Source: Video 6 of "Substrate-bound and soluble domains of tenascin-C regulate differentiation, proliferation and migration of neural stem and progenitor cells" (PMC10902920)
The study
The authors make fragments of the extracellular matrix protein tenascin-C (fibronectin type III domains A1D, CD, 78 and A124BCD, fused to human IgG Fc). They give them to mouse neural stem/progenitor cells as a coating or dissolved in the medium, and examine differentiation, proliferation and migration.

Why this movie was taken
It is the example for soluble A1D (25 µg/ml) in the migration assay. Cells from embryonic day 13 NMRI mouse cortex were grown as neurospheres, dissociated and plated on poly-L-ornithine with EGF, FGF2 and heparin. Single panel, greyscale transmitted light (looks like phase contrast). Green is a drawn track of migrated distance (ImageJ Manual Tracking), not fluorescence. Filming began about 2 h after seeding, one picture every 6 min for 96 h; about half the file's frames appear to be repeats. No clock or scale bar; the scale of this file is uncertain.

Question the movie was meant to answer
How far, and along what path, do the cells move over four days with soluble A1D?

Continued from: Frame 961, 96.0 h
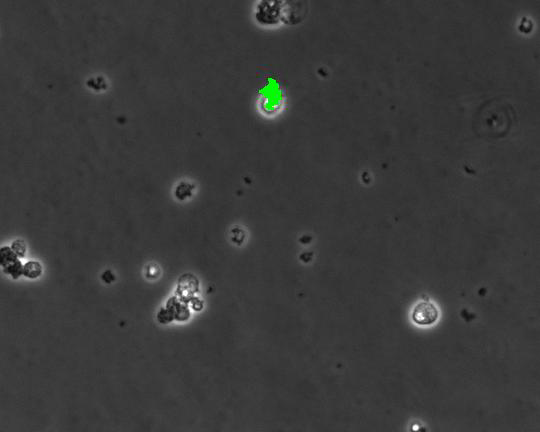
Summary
Embryonic cortical progenitors must grip the substrate and keep one leading side to migrate. Here the cells kept remodelling but rarely turned that activity into travel. One progenitor divided within the first 0.4 h, so soluble A1D did not block that division. Cells then made short processes that retracted on changing sides. Touching cells acted mostly on each other: live cells carried corpses around, and the early daughters stacked, swung around shifting footholds, rounded up and vanished together by 55.8 h, probably detached. Death spread unevenly: cluster cells by 8.4 h, the right-hand group by 34.4 h, the top-edge and isolated upper-left cells at about 42–43 h, and the last active left-hand cells by about 64 h. The tracked progenitor alone stayed clearly active to 96 h, single and near its starting place.

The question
The movie partly answers it. The tracked cell follows a tangled, back-and-forth path spanning little more than one cell diameter. Relative to fixed debris, it ends a little over half a diameter below its start. The 0.0, 35.4, 54.2, 55.8 and 96.0 h frames show the track thickening in place, then the cell ending lower. Some neighbours moved farther, including the daughter pair and the left-edge group, but rolling or drift may contribute. Distance in micrometres cannot be given without a scale. In the authors' companion movie with PBS on the same poly-L-ornithine, the tracked cell also stays near its start for about the first day. Its path then spans roughly ten cell diameters by 35 h and more than twenty by 96 h, while cells multiply into large spheres. Poly-L-ornithine alone therefore need not prevent travel or growth. Elsewhere it increased migration of rat neural progenitors compared with poly-L-lysine and fibronectin [PMC5118728]. The contrast is striking, but it is one field each; the control track follows a growing cluster that may roll, and most neighbours here died. It cannot show whether A1D, poor survival or chance kept this cell in place.

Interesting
The daughters changed footholds and swing direction while remaining attached. Cell–cell adhesion may outlast substrate grip and divert motility away from travel. I am fairly sure of the pivoting, less of the cause and, given the picture interval, of each direction. Blocking N-cadherin or adding laminin, with labelled daughters and faster imaging, would test it.

Two cells grew long processes just before they were lost. The upper-left cell was round at 41.4 h, bore long processes by 41.8 h and was a remnant by 43.0 h; the left-edge cell stretched out at 61.6–61.8 h and its bright body was gone by 62.4 h. I am sure of the first sequence, moderately of the second at the field edge. It could be a last response to stress or coincidence; live calcium, actin and membrane-integrity reporters in many cells would tell.

Several cells collapsed within 0.2–0.4 h while still bright, and the top-edge cell formed a lasting pale blister. This suggests membrane rupture rather than slow shrinkage; I am moderately sure of that, and unsure of the trigger. Live propidium iodide and annexin V, caspase and necroptosis inhibitors, and Fc-only and higher-density controls would test death mode, A1D and isolation.

